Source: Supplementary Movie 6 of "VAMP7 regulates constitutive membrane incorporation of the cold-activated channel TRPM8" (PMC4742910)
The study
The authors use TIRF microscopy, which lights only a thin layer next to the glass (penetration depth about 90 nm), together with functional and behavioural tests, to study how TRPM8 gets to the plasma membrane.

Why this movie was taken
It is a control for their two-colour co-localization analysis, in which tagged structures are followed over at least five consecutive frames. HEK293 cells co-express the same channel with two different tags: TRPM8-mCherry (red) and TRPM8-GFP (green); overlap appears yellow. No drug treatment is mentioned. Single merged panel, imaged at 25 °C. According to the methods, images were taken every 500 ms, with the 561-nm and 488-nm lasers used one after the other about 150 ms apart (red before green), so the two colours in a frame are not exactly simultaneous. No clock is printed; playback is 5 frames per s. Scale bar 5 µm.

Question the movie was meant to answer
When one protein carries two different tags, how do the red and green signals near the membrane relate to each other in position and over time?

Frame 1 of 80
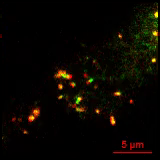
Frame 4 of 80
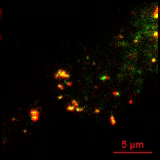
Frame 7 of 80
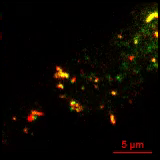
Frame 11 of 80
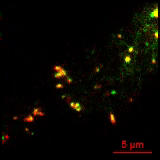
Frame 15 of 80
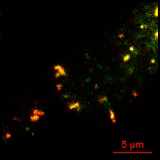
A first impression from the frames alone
TRPM8 compartments at one end of the field stay mCherry-rich while the rest carry both tags more evenly. Seen: the lower-left cluster stays orange-to-mCherry-rich for the whole movie. The measured GFP/mCherry ratio is about 0.3–0.5 there against 0.7–0.9 elsewhere, fluctuating without a steady fall. Later carriers at the far lower-left edge (about frames 43–59) are also mCherry-rich. Uneven 488/561 illumination cannot be the whole cause, because carriers at the same far edge look two-tag or GFP-rich in frames 20–26. Timing cannot explain a stable ratio, and depth should change it little. Inference: this may be an older or degradative compartment where mCherry outlasts GFP, dense packing with GFP-to-mCherry energy transfer, or part of a neighbouring cell with different expression. If compartment identity changes the ratio of two tags on one protein, the co-localization control is less neutral than assumed.

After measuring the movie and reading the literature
Redder corner is probably a neighbouring cell
In one movie of cells making a cold-sensing channel with red and green tags, the lower-left corner is steadily redder than the main cell; it is set apart by a dark gap, so a second cell that made less of the green version is the likeliest cause, but uneven lighting across the field cannot be ruled out.

First, what could not be tested: no membrane dye, organelle marker or flat-field image exists, and none of the five other movies carries TRPM8 with both tags. The cause is therefore inferred from one corner of one movie.

What is seen is solid. HEK293 cells carried the cold channel TRPM8 with two tags, and the lower-left corner is redder than each of three main-cell regions in 80 of 80 frames. The cluster there has a green/red display ratio of 0.40, against 0.64 in the nearest main-cell clusters. Of tracks lasting at least five frames, 5 of 7 in the corner fall below 0.45, against 13 of 70 in the main cell, and 0 of 70 main-cell groups of the same size is as low. The difference survives comparison at equal red brightness. It is not exclusive: two corner tracks (0.51, 0.52) overlap the main cell.

The likeliest cause, about even odds, is a second cell that made less TRPM8-GFP. The corner has its own footprint from the left edge and a dark gap; 0 of 77 tracks spans the gap. Cluster, small carriers and weak haze share the low ratio (0.40, 0.33, 0.35), as expected of a whole cell rather than one organelle. Variable ratios between co-transfected cells are known (PMC3219669), and Movie 1 shows an adjoining green-dominant region.

Several measurements go against this. With tracks as the unit, a diagonal trend across the whole main cell predicts the corner fully (log residual 0.008, 95% -0.28 to 0.31). Leaving out the hazy right side (x>120), the trend vanishes and the corner lies below it (-0.63, -1.10 to -0.17). An earlier object-level test rejected the gradient but counted long-lived objects repeatedly. Movie 5 also shows a left-right trend. Uneven lighting thus remains a serious rival. The gap is faintly red, slightly above off-cell background, so a thin bridge is not excluded.

A compartment effect is possible, since main-cell sites differ from 0.31 to 1.04, but the corner does not favour it, and the paper finds near-membrane TRPM8 mostly non-acidic. The first reader's green-rich far-edge carriers were not upheld (0.40-0.62 at frames 22-25).

The paper uses this condition as a positive control scored 100% in six cells. That score asks whether green moves with red, not how bright each is, so this finding does not undermine it. Figures 1-4 and the supplement examined give no tag ratio. The finding is real but probably ordinary.

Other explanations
1. Illumination/TIRF gradient across the field, about 28% as main cause. For: all-cell track fit predicts LL with no residual; object plane fit predicts 0.47 against 0.40 observed; Movie 5 has a left-right trend. Against: the trend rests on the hazy upper right; without x>120 the in-cell slope is not different from zero (-0.0076 to 0.0031) and LL lies below it (log residual -0.63, 95% -1.10 to -0.17). An object-level bootstrap also left LL below the full trend (-0.34, -0.45 to -0.23), but it repeats the same long-lived objects and so is less strict than the track test. Not excluded.
2. Compartment effect in one cell (old or degradative, mCherry outlasting GFP), about 12%. For: main-cell sites differ, 0.31-1.04, and 13/70 main tracks are below 0.45; GFP quenching and mCherry persistence are well known (PMC3931630). Against: small carriers and haze in LL share the low ratio; the paper finds 95.5% of near-membrane TRPM8 structures Lysotracker-negative, though selection by GFP could miss quenched ones. No marker here, so untested.
3. Energy transfer by dense packing, about 3%. Against: small sparse LL objects are at least as red as big ones, and bright central-left clusters are 0.64. No acceptor bleaching, so untested.
4. 150 ms lag, saturation, compression, green clipping, about 7%. The lag cannot make an 80-frame regional difference. LL ratio does drop from 0.46 to 0.31 as red dims, showing some offset effect, but the difference remains at matched brightness.

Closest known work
Nearest: PMC3219669 (opened, passages): co-transfecting two plasmids gives high cell-to-cell variation in the relative level of two fluorescent proteins. Same: the cause proposed here. Differs: CFP/YFP reporters, not a channel, not TIRF; what is left as new is only this one TRPM8 example. PMC3931630 (opened, passages): acid quenching and tag cleavage as pitfalls of lysosomal fusions, mCherry being acid resistant; the compartment rival, but with lumenal proteins, whereas TRPM8's C-terminal tag should face the cytosol (established knowledge). PMC2952625 (opened, passages): TRPM8-EGFP near-membrane particles in TIRF, single colour, so no ratio. Search listings only, not opened: PMC10085801, PMC12297979, PMC4725204, PMC6548237.

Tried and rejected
Saturation and green clipping: tested by matched red-intensity bins; difference remains, with some offset effect. Gradient as sole cause: NOT rejected; rejected by the object-level bootstrap and by the track fit without x>120, but not by the all-cell track fit. Carrier crossing the gap: first hits in 36 frames were the cluster rim at x=46-49; 0 of 77 tracks cross. Bleaching: both colours fall without a steady ratio change. Circular-aperture ratios fluctuate more (LL 0.29-0.55) because the cluster moves, so object sums were preferred. Green-rich far-edge carriers: not upheld by object sums.

